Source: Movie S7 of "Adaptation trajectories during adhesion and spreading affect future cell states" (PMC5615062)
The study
The authors seed human mesenchymal stem cells (hMSCs) at low density on collagen or fibrin hydrogels, or on polyacrylamide gels coated with these proteins, and follow adhesion, spreading and later cell behaviour.

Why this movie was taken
It belongs to a set of bead displacement recordings comparing substrates; this one is on a fibrin gel (identified from the file number and supplement list; the frames do not name the gel). Fluorescent beads were mixed into the gel as position markers for tracking the matrix. Left panel: beads, white on black, with coloured tracks drawn over them in later frames; the colour code is not explained but may represent time. Right panel: the cells in transmitted light, probably phase contrast, apparently the same field. One image every 10 min; the printed clock runs from 00:00 to 11:30 (h:min). The methods say initial bead positions were taken about 20 min after seeding. No scale bar.

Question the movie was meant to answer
Do the beads in the gel move during the recording, and if so where, when and in which direction relative to the cells and their shape?

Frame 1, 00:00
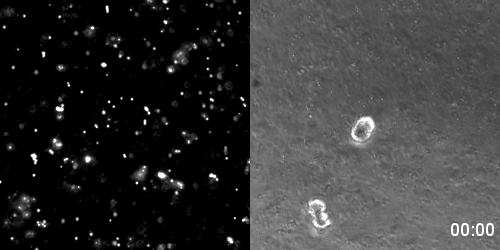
Human mesenchymal stem cells have just settled on a soft network of protein fibres, probably fibrin, and have hardly begun to engage it. Such cells normally bind fibrin through integrins, including αvβ3, and assemble adhesions that link the fibres to actin. Myosin II then pulls on that actin, so a spreading cell draws its substrate inward. Fibrin fibres can carry this pull many cell diameters and stiffen or align under it, and the altered matrix could in turn guide the cell's shape and its neighbours. The beads embedded in the gel report this: inward bead movement would reveal traction, and its direction would show how force relates to cell shape.

At present one cell is compact and slightly oval, its bright phase halo indicating a thick body with no visible protrusions. The second, lower site is elongated and pinched in the middle; it may be two touching cells or one irregular, blebbing cell. Neither shows a thin, spread lamella, so adhesion is probably at an early stage. The beads are scattered singly and in clumps, some blurred because they lie at other depths. They supply the reference positions; a single frame cannot show whether the cells have already deformed the gel.

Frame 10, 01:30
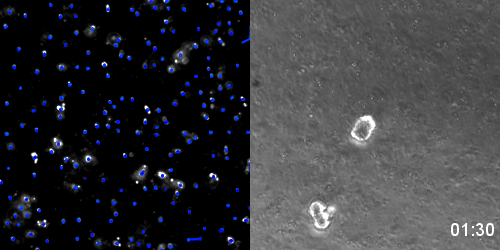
Over these 90 minutes the cells change shape without measurably pulling on the gel. Nearly every bead track is still a dot, including those around both cells, so any matrix displacement is below what the tracks resolve. Two longer tracks, both far from the cells, appear abruptly while neighbouring beads stay put; they are probably linking errors or loose beads rather than traction.

The upper cell stays compact and bright-rimmed, with no lamella. The lower site is restless: its outline bends, pinches and re-forms between images, and by 01:20 a rounded lobe bulges from one side. This favours blebbing, in which myosin tension pressurises the cell and pushes membrane out where the cortex is weak or detached. Two touching cells remain possible.

If so, contractility is already active at that site, but the force is probably balanced within the cortex because too few integrin adhesions couple it to the fibres. The still beads also provide a stable baseline for detecting later pulling.

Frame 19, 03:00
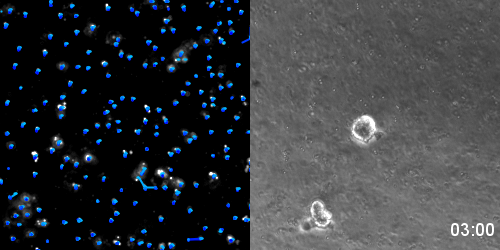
Both cells now push out small, low-contrast protrusions, but the gel still shows no pull directed toward them. Until about 02:30 the lower site keeps blebbing: its side lobe breaks into small knobs, then is gone by 02:20, leaving a compact oval body by 02:40. A lobe that comes and goes like this favours one blebbing cell over two touching cells. By 02:50 this cell has a darker extension on the opposite side, rounded at its tip, and the upper cell, which rounds up at the same time, has a smaller one. The upper one is thin and may be a first actin-driven contact with the fibres; the lower one could equally be another bleb.

The bead tracks lengthen abruptly at 02:40, but by about the same small step near and far from the cells, and the gel texture behind the cells makes the same step at 02:50. This is drift of the whole field, not traction, which would converge on a cell. It also shows that the bead images run one image, 10 min, ahead of the cell images. The order of gel and cell events is therefore best read from the gel texture beside the cells, which shares their clock. The long, kinked track at a bead clump between the cells is probably mislinking.

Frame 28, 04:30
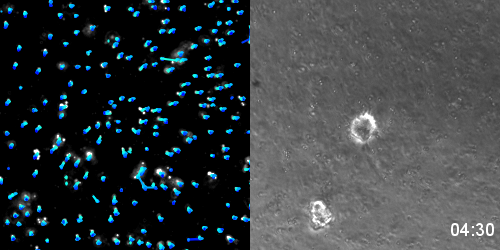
The upper stem cell has begun pulling on the gel. It turns angular at 03:40, and the gel first moves inward by 03:50, so the two start within one image of each other; bead tracks date the onset 10 min earlier only because their images run ahead. With drift removed, gel comes in most from above right, the left and below left, least from above left, lower right and directly right. Drift cannot produce such opposed directions. Above right the movement hardly fades out to about six cell diameters, as expected if tensed fibres carry force far; hMSCs on fibrin are known to displace it several cell lengths away (PMC2711623).

The cell does this while still compact. From about 04:00 it grows a fringe of short spikes, probably filopodia or retraction fibres gripping the network. Traction thus precedes flat spreading; adhesions probably now couple myosin tension to the fibrin.

The lower cell keeps sending out and withdrawing lobes, with no clear convergence of gel on it. The extensions noted at 03:00 vanished from both cells within 20 minutes, so they were not stable spreading.

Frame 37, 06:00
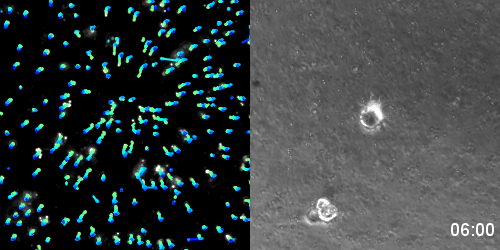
The upper stem cell has polarised and pulls the gel in harder, in two bursts separated by a pause. By 04:50–05:00 it has spikes at its upper right and a thin process on its lower side, while gel moves in from above, lower right and below. At 05:10–05:20 the pull stops and the gel slips back very slightly, and the lower process is gone by 05:20, as if that anchor had released. From 05:30 to 06:00 gel comes in from all sides, more than in any earlier half hour. Over the same period the upper-right spikes broaden into a fringe, and since 04:30 the rounded body has shifted just over half a cell diameter that way. The spikes probably grip fibrin fibres, and myosin tension then draws fibres and body together.

The gel above the cell was not a weak side: slow upward drift of the whole field hid its downward movement in the tracks until about 05:20. Apart from the brief slip, the gel remains loaded, and traction still comes without a flat lamella.

The lower cell keeps throwing out and retracting lobes. Gel beside it drifts toward the upper cell but does not converge on it, so blebbing still produces no detectable traction of its own.

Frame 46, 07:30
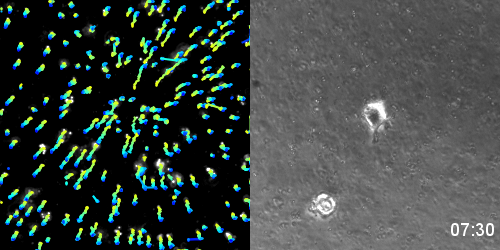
The upper stem cell now concentrates its pull along one axis, drawing in gel from above right and from the left and below left, and it begins to elongate roughly that way. The pull from above right builds from 06:20 and is strongest between about 06:30 and 07:20, moving gel by nearly as much six cell diameters away as beside the cell. Gel above left and to the lower right even moves slightly outward until 06:50, so little is gained across the axis. At 07:30 gel above right and to the left slips back a little, the first sign that this grip is loosening.

Fine spikes appear on the cell's lower side at about 06:40, lengthen into a narrow process by 07:20, and leave the body angular and tapered by 07:30. The directional pull starts an image or two before these spikes and continues as they grow, so it was under way before the second process formed. Fibrin fibres probably aligned and stiffened along the tension axis, favouring adhesions there.

The lower cell still blebs, rounding up again by 07:30, with no convergence of gel on it.

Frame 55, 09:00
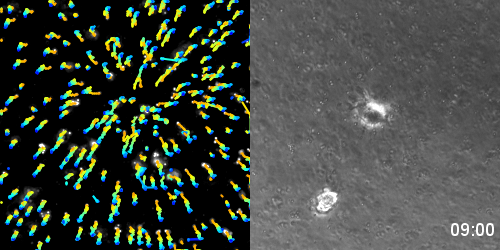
The upper stem cell lets go along its earlier axis, then pulls across it harder than at any time so far. At about 07:50 the fringe at its upper right collapses, the gel there recoils outward, gel to the left and below left slips back too, and the body moves slightly toward the lower process. The process keeps lengthening until about 08:20, so elongation here goes with lost grip at the other end rather than rising pull.

New spikes appear at the upper left by 08:10, and from 08:10–08:20 gel above left and at the lower right begins to move in. The process thins and is withdrawn by 08:40, leaving a rounded body ringed by fine spikes, densest toward the upper left. From 08:30 to 09:00 gel converges from every side, mostly from above left, lower right and above, about twice as much as in the strongest earlier half hour. These opposed movements cannot be drift.

Adhesions at the old fringe, then under the process, probably released while the new spikes gripped fresh fibres, so the 07:30 elongation was a transient polarity. The axis relaxed only partly; the fibrin may have deformed lastingly, or some pull remains.

The lower cell still blebs, pushing out a round lobe at 08:40 that is largely withdrawn by 09:00, with no convergence of its own.

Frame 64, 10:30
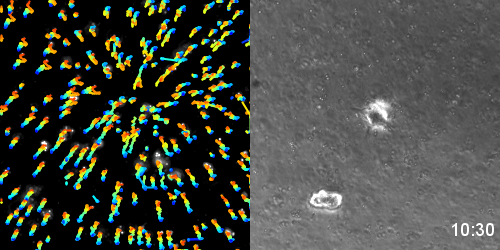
The upper stem cell lets go of the axis it had just pulled, the gel there springs back, and within the same interval a new pull begins. Its spikes swing from the upper left to the left by 09:20–09:30, then are withdrawn by 09:40, leaving a rounder body. The recoil starts at 09:20, while spikes are still visible, and lasts until about 09:50. Gel above left loses roughly two thirds of its inward displacement, gel above and at the lower right about a third, and averaged around the cell about 30% is lost. Drift is small here, so this is elastic recoil, probably because adhesions slipped or detached. Gel above right and to the left and below left largely keeps its displacement, so either tension persists there or the fibrin has deformed lastingly, as cell forces are known to do in fibrin gels (PMC6472805).

From about 10:10 gel moves in again from all sides, gently, as new spikes appear at the left and lower edge and the cell turns angular. Its cycles of gripping and releasing have still not produced a stable lamella.

The lower cell stretches sideways from 09:40 and pushes out a round, necked bleb at 10:00 that is reabsorbed by 10:10, leaving it oblong. Gel still does not converge on it.

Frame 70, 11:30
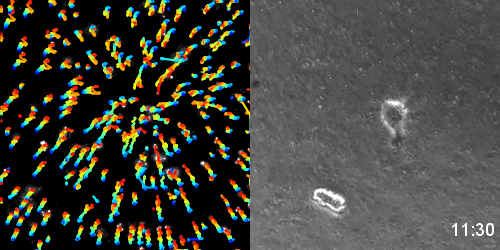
The upper stem cell strengthens the grip it began to renew before 10:30, and changes shape as it does so. Gel moves in most strongly around 10:50 and on until about 11:10, first mainly from above right, then from above, lower right and below; it has stopped by 11:30, when gel on the left slips back slightly. From 10:40 the cell pushes a thin, dark process out at its lower right. By 11:10 this has become a tapered stalk with a flat, ragged tip, still there at 11:30, while a spiky fringe forms at the opposite, upper right side. The body moves about two thirds of a cell diameter to the right and its halo dims, suggesting it is flattening. A shared sideways step at 10:40 is drift, but the opposed shifts from above and below are not. Adhesions at both ends probably anchor the fibres while myosin pulls them together.

The inward pull had resumed before this process appeared and peaked as it grew, so here too force does not wait for elongation. One lasting extension is not yet stable spreading.

The lower cell bends, then forms a round bleb at 11:10 that is largely reabsorbed by 11:20. Gel still does not clearly converge on it, so through the recording's end its shape changes produce no detectable traction of their own.

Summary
A stem cell deforms fibrin when myosin tension reaches the fibres through adhesions; linked fibres then spread the pull. That machinery is known from other work and not labelled here. Until about 03:40 both cells were rounded or blebbing and the gel showed no convergence, only a shared step that is drift. From 03:40–03:50 the upper cell turned angular and began drawing gel inward while still compact. By 06:00 it was spiky, had shifted toward its fringe, and pulled from all sides. At 06:30–07:20 it pulled mainly along one axis, reaching about six cell diameters, and elongated along it. At 07:50 its upper fringe let go and that axis partly recoiled. At 08:30–09:00 it pulled across that axis, with the strongest convergence of the recording, and withdrew its process. About 30% of the displacement was lost by 10:00, with most of the recoil at 09:20–09:50. Pull resumed from 10:10, peaked near 10:50, and a new process grew from 10:40. Net inward displacement at the end was slightly above the 09:00 level. The lower cell blebbed throughout without detectable traction of its own.

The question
Largely answered for one cell. The gel clearly moves, mainly toward the upper cell, from opposed sides, which drift cannot explain. Movement starts while the cell is compact, before lasting elongation, and the 06:30–07:20 axis roughly matches the 07:30 shape. The link to shape is loose: the process kept lengthening while that axis recoiled, and the strongest pull came as the cell rounded up. The final process appeared after pull had resumed. Around the lower cell, local convergence is within error. In the paper's movie on collagen-coated polyacrylamide a cell spreads by 01:30 and bead tracks stay almost dots for 11:30, so converging tracks are not a tracking artefact; in the collagen gel movie beads converge by about 01:10, much earlier than here. Limits are drift, mislinked tracks, bead images running 10 min ahead of cell images, no scale bar, one pulling cell, and no cell-free or myosin-inhibited control. Bead displacement alone does not give force.

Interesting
First, the lower cell ends about half a cell diameter higher and somewhat to the right. Movement of the gel around it, drift included, accounts for about half of the upward shift and little of the rightward one. Its neighbour's traction and drift may therefore carry it partly, making gel flow look like migration, while its own shape changes add the rest. Moderately sure; ablate the upper cell and see whether the shift stops.

Second, the two cells differ: one blebs without pulling, the other pulls through spikes. Blebbing may reflect cortical contractility poorly coupled to integrins, or a damaged cell. In the paper's other fibrin movie a cell that blebs for over four hours then spreads with many spikes, which favours delayed adhesion over damage. The difference is clear, the cause uncertain; image actin and paxillin with a viability dye, and test integrin-blocking antibodies.

Third, the upper cell grips, releases and regrips in new directions, moving over one cell diameter without a stable lamella, and one axis keeps its displacement while another recoils. It may be sampling the network, or lasting fibrin deformation may bias later grips; cell forces can remodel fibrin irreversibly within an hour (PMC6472805). The cycling is clear in this one cell, its purpose speculative; image labelled fibrin, then relax the cell with blebbistatin or cytochalasin D and measure the displacement that remains.

